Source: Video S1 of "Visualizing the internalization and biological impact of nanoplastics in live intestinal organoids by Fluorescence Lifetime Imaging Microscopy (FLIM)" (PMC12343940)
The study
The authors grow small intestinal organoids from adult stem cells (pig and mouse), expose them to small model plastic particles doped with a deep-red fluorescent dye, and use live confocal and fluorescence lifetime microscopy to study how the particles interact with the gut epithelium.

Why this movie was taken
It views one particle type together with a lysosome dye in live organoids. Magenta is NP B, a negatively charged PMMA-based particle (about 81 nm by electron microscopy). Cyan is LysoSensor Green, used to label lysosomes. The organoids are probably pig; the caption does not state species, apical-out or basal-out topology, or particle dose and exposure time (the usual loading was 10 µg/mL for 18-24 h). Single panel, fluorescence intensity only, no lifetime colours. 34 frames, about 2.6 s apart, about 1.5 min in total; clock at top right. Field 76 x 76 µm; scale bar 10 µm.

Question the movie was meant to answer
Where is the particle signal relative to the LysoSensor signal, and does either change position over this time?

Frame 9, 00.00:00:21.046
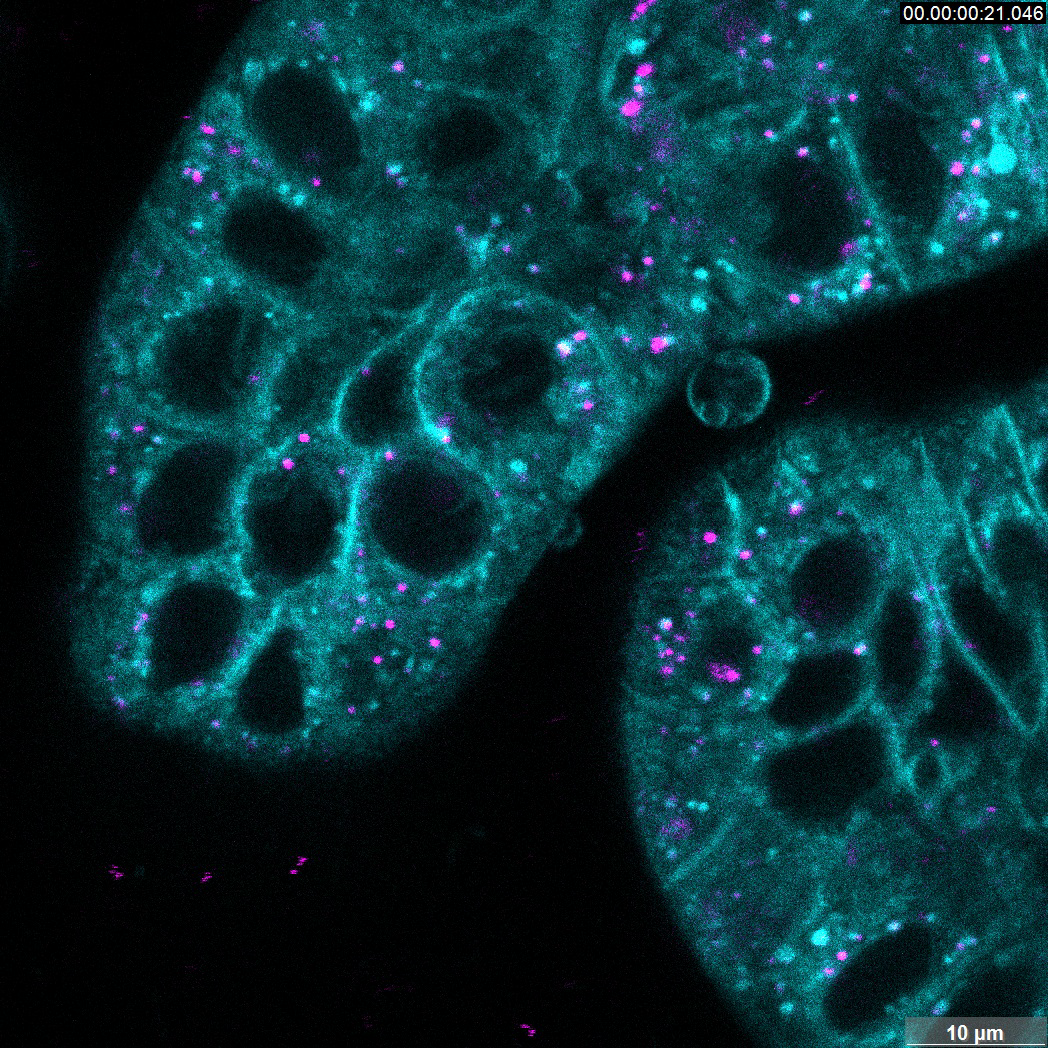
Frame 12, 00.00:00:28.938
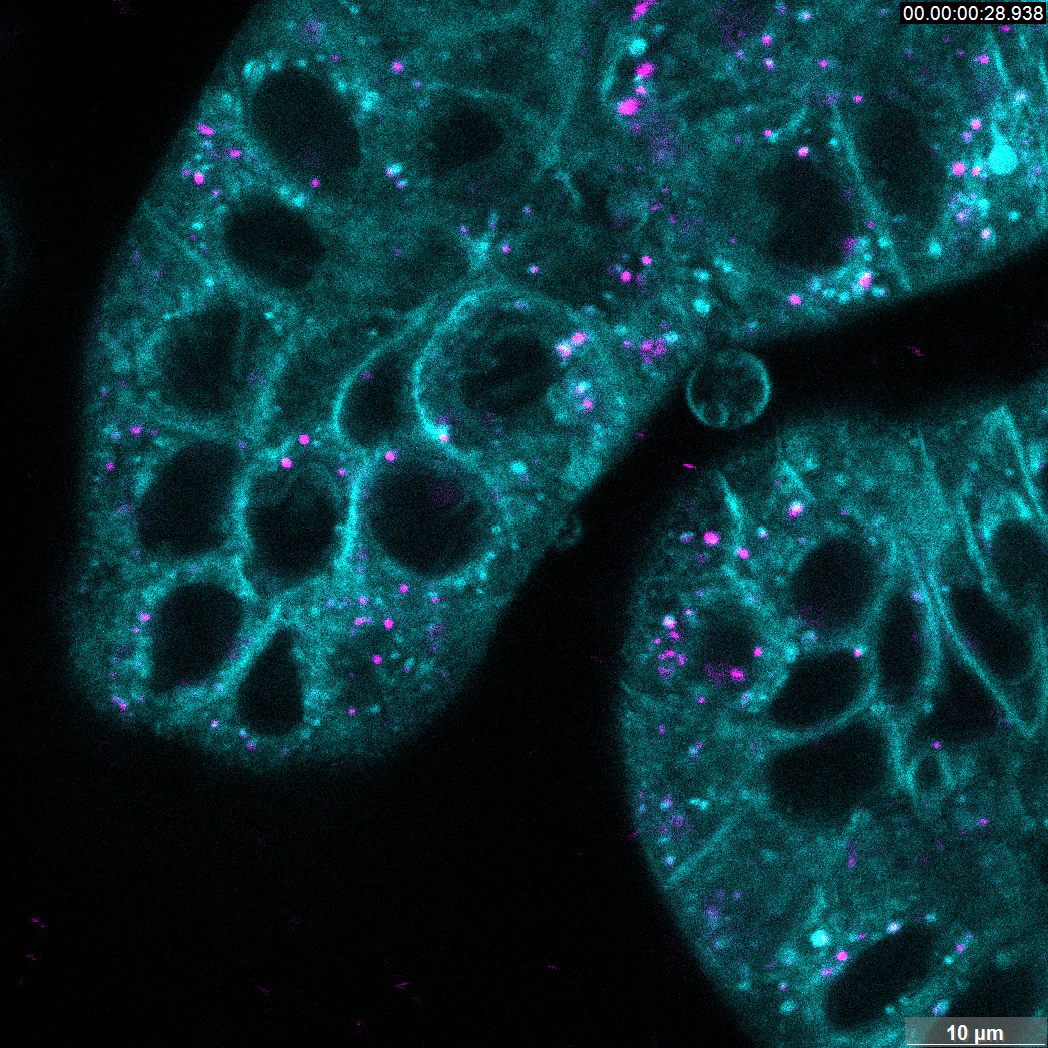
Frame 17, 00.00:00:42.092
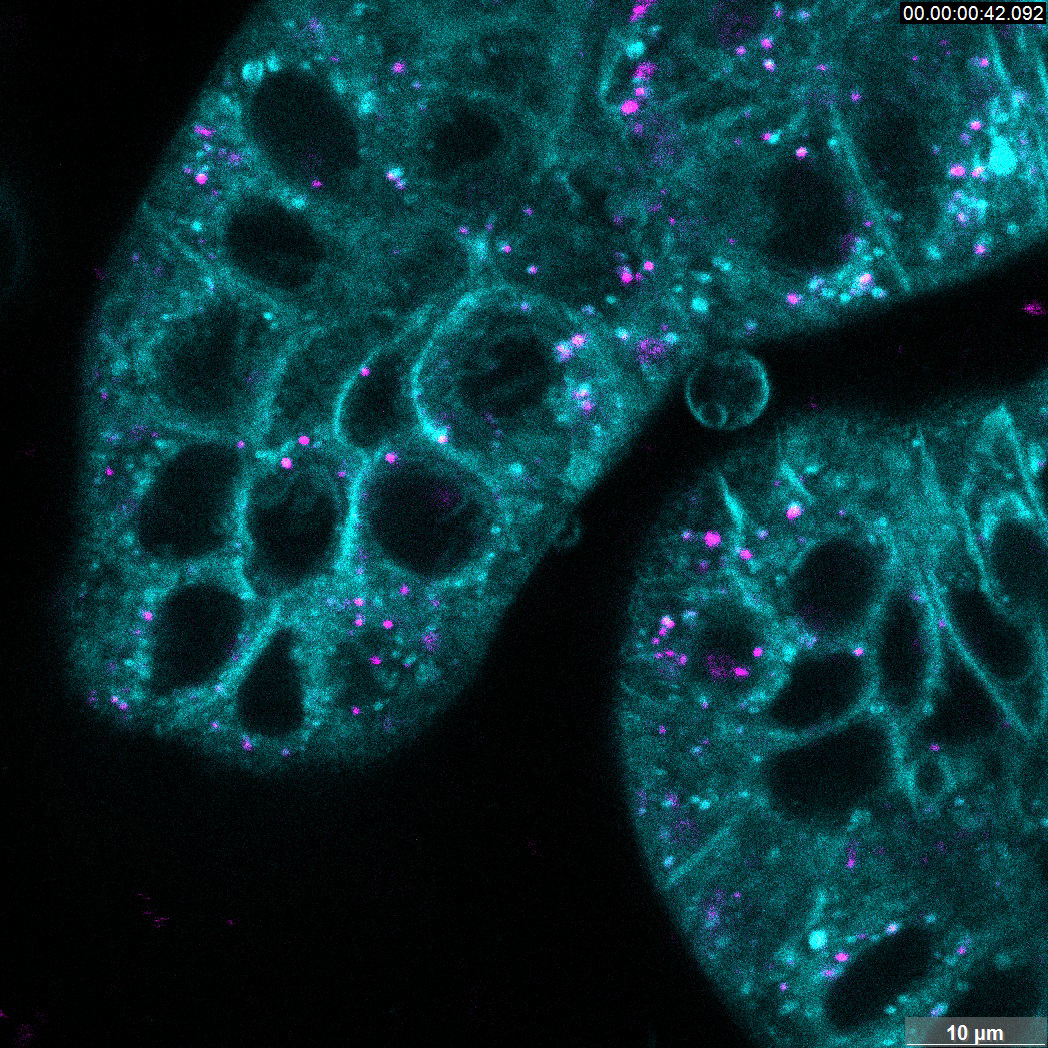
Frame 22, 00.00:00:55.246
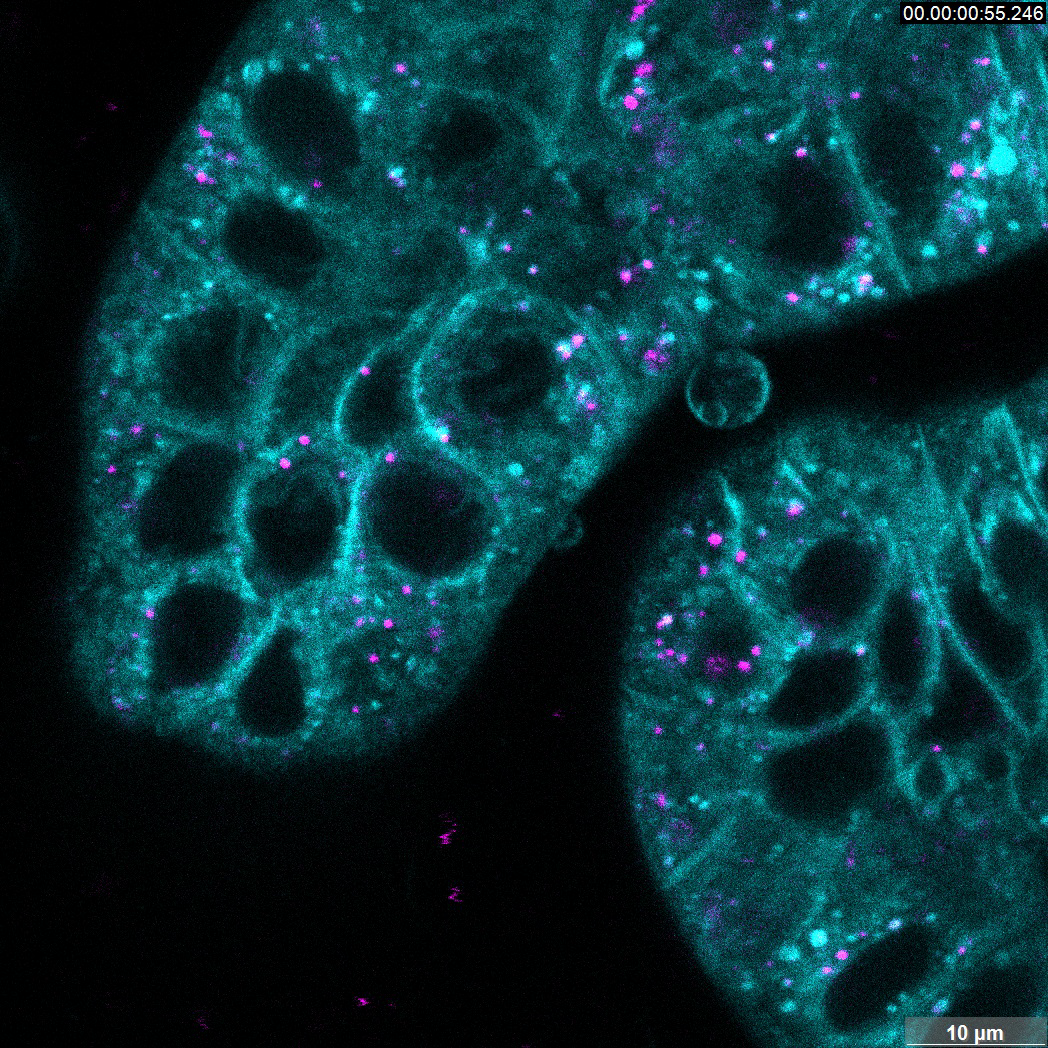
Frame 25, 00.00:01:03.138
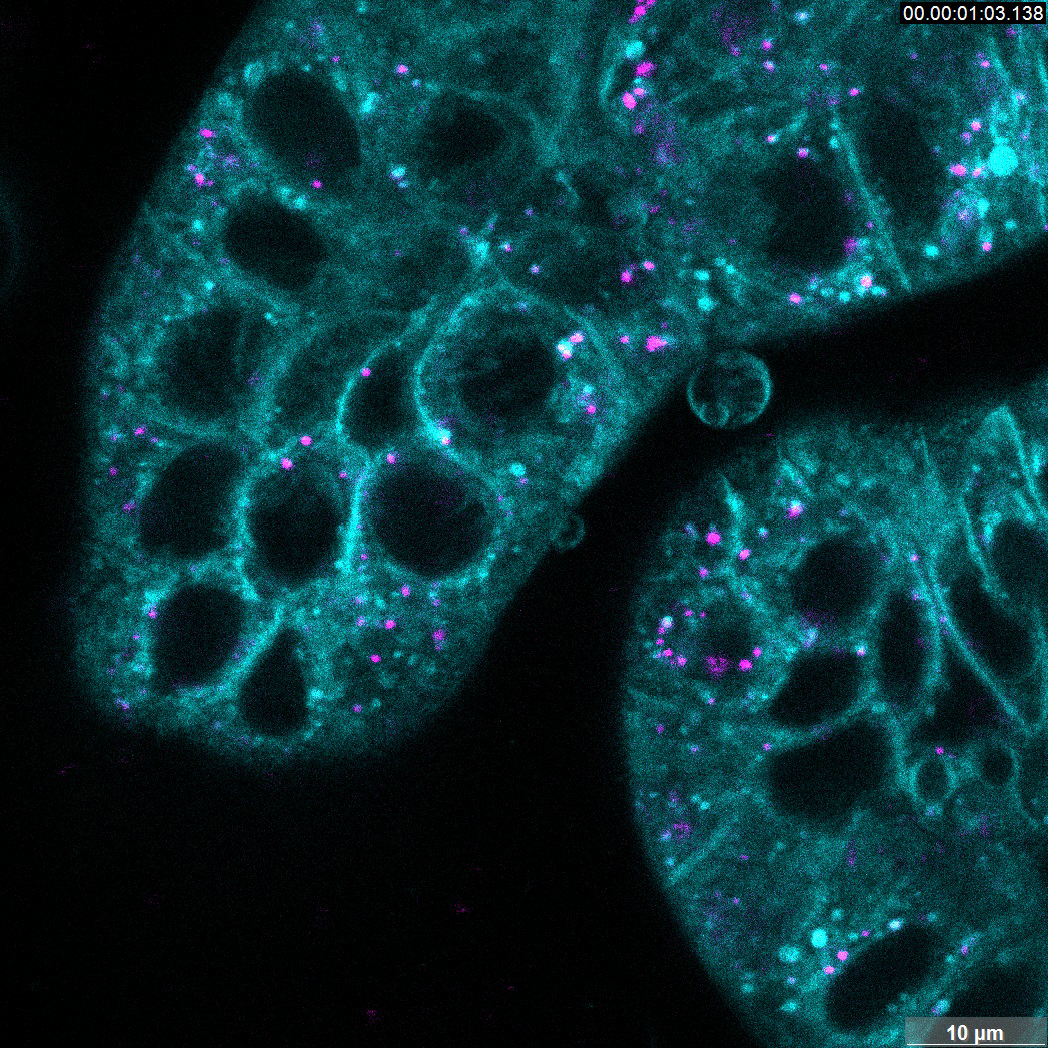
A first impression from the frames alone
Two distant NP B sites seem to disperse and re-compact at about the same time. The notes treat dispersal beside the sphere as a local event. On the contact sheets, a second spot near the lobe tip follows a similar course: compact in the early frames, a faint grainy patch from about frames 11-12, dim through about frame 24, then a compact spot again by about frames 25-27. The second lobe's irregular patch also resolves into a spot plus a diffuse part near frame 12. Independent endosomes have no obvious reason to switch together, so a common cause is worth testing. The simplest is a small focus or tissue excursion, which would weaken the vesicle-regrouping reading. Against a plain focus excursion, many neighbouring spots stay sharp, and the dark profile that emerges in the second lobe from about 25 s does not go away at 63 s. A lobe-wide pulse of cytoplasmic or cytoskeletal motion is a more speculative alternative. The timing at the second site is read by eye.

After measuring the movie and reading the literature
Two plastic-filled spots blur and sharpen, loosely together
Two bright plastic-loaded spots in a gut organoid both blur and sharpen again within about 40 seconds, but only partly in step, and a single imaging plane cannot tell whether they move in depth or truly come apart.

The first reader saw two bright NP B spots, one beside the extruded sphere (A) and one near the lobe tip (B), about 28 µm apart, seem to disperse and re-form together, and asked for a common cause.

First, what cannot be tested: the movie is a single plane, so depth movement and true loosening cannot be separated. And one test went against full independence, below.

Both changes are real (2 of 2 sites, one movie). A is saturated to frame 11, falls to 103-123 in frames 13-16, widens from 1.4 to 1.9 µm, and is compact from frame 25. B collapses at frame 11, widens from 0.9 to 1.6 µm, and is compact by frame 27.

The timing is shared only in part. B blurs three times (frames 3-4, 10-17, 20-26), A clearly once. At frame 20 B blurs while A recovers. Frame-to-frame changes are uncorrelated (0.01). Yet the slow traces correlate (0.68; 2.8% of dynamic pairs do as well), and A has small echoes of B at frames 2-3 and 18-19.

A plain focus excursion fits poorly. Five of six measured neighbours stay steady, and cyan sharpness is flat. The sixth, left of A, dims, so a local shift there is possible. Image similarity shows no return, but that test's control worked for only one of two patches.

Against complete independence, 12 of 128 NP spots dim during frames 11-23 and 3 brighten, beyond surrogates (p < 0.01), and this survives removing A and B. LysoSensor puncta (p = 0.25) and S2 particles (p = 0.28) show no such excess. The dimming spots are spread over both lobes and share contrast only within about 2 µm. A small sample shift, or chance in one movie, could explain it.

How can a spot look dispersed? In S2 a bright pair becomes a ring-textured disc beside a sharp spot (by eye), and another spot widens as it dims. This resembles single bodies leaving the plane. At A, sub-spots persist between frames, which suggests several bodies and possible loosening.

I favour mainly separate, local changes (about 55%), with a small shared depth shift as the main rival (about 22%). The claim covers these two sites only.

The paper reports 'dynamic intracellular mobility' and shows this field as a still in Figure S8. The nearest opened paper, PMC9035719, already describes 3D motion of particle-loaded vesicles, mostly lateral. A fast z-stack would decide.

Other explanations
1. Local motion plus a small shared depth shift of the sample: about 22%. For: the NP excess, partial A-B sharing. Against: cyan puncta not synchronised (p = 0.25, n = 285); 5 of 6 neighbours steady. Not excluded.

2. A whole-field focus excursion and return as sole cause: about 6%. Against: the same neighbours, flat cyan sharpness, and no return in image similarity in either lobe. That last test is weak: it is dominated by drift, and its positive control worked for 1 of 2 patches in the reader windows (B +0.22, A -0.05).

3. Lobe-wide cytoplasmic or cytoskeletal pulse: about 6%. For: the NP excess. Against: the dimming spots lie in both separate lobes; contrast is shared only below 30 px (mean product 0.14, 46 pairs) and about 0 at 120-500 px; tissue drift has no step at f11-12 or f25. No cytoskeletal marker, so untested directly.

4. True dispersal and regrouping driven by one common signal at A and B: about 4%. Nothing couples A to B specifically.

5. Free particles jiggling during the line scan: under 5%. Residual correlation is alike along and across lines (A 0.36/0.41, B 0.21/0.20).

6. Bleaching, encoding or splice: under 2%. Clipping hides true signal loss but does not create the spread.

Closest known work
Nearest opened: PMC9035719 (passages). 3D tracking of 100 nm particles in endocytic vesicles of A549 cells. Same: endocytosed particles of similar size, axial and lateral vesicle motion. Differs: flat cell line; no blur-and-recover episodes or paired timing in the passages read. Its finding that directed motion is lateral and axial motion constrained counts mildly against depth excursions, though epithelial organoids are not flat.
PMC6142892 (passages): endosome and lysosome time-lapse datasets, general motility.
PMC8870300 (passages): nanoparticle tracks by fast FLIM; no dispersal in passages read.
PMC8774281 (abstract only): lysosome runs and pauses with nanoparticle cargo.
PMC6125338 (abstract only): myosin-II affects vesicle fluctuations.
Left as new: only that NP B bodies in an organoid show reversible blurring, and a weak unexplained NP excess in one movie.

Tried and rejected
Circular shift of the two traces: few independent shifts. Seed bias in the window test: repeated with seeds from other frames, same result. Image return index: control worked for 1 of 2 patches. Injection: 10 of 135 dimmed spots detected, 5 not, so the test cannot see a smaller shared event. Automatic spread classes: tracker swaps, not used as counts. S2 diameter at (531,847) followed the wrong neighbour, so the a check case is by eye. S2 crops in checks had swapped coordinates. My first draft said about 12 dip events overlap the window; the list gives 24 of 32 overlapping, 10 of 32 starting in f10-14, and this is corrected.

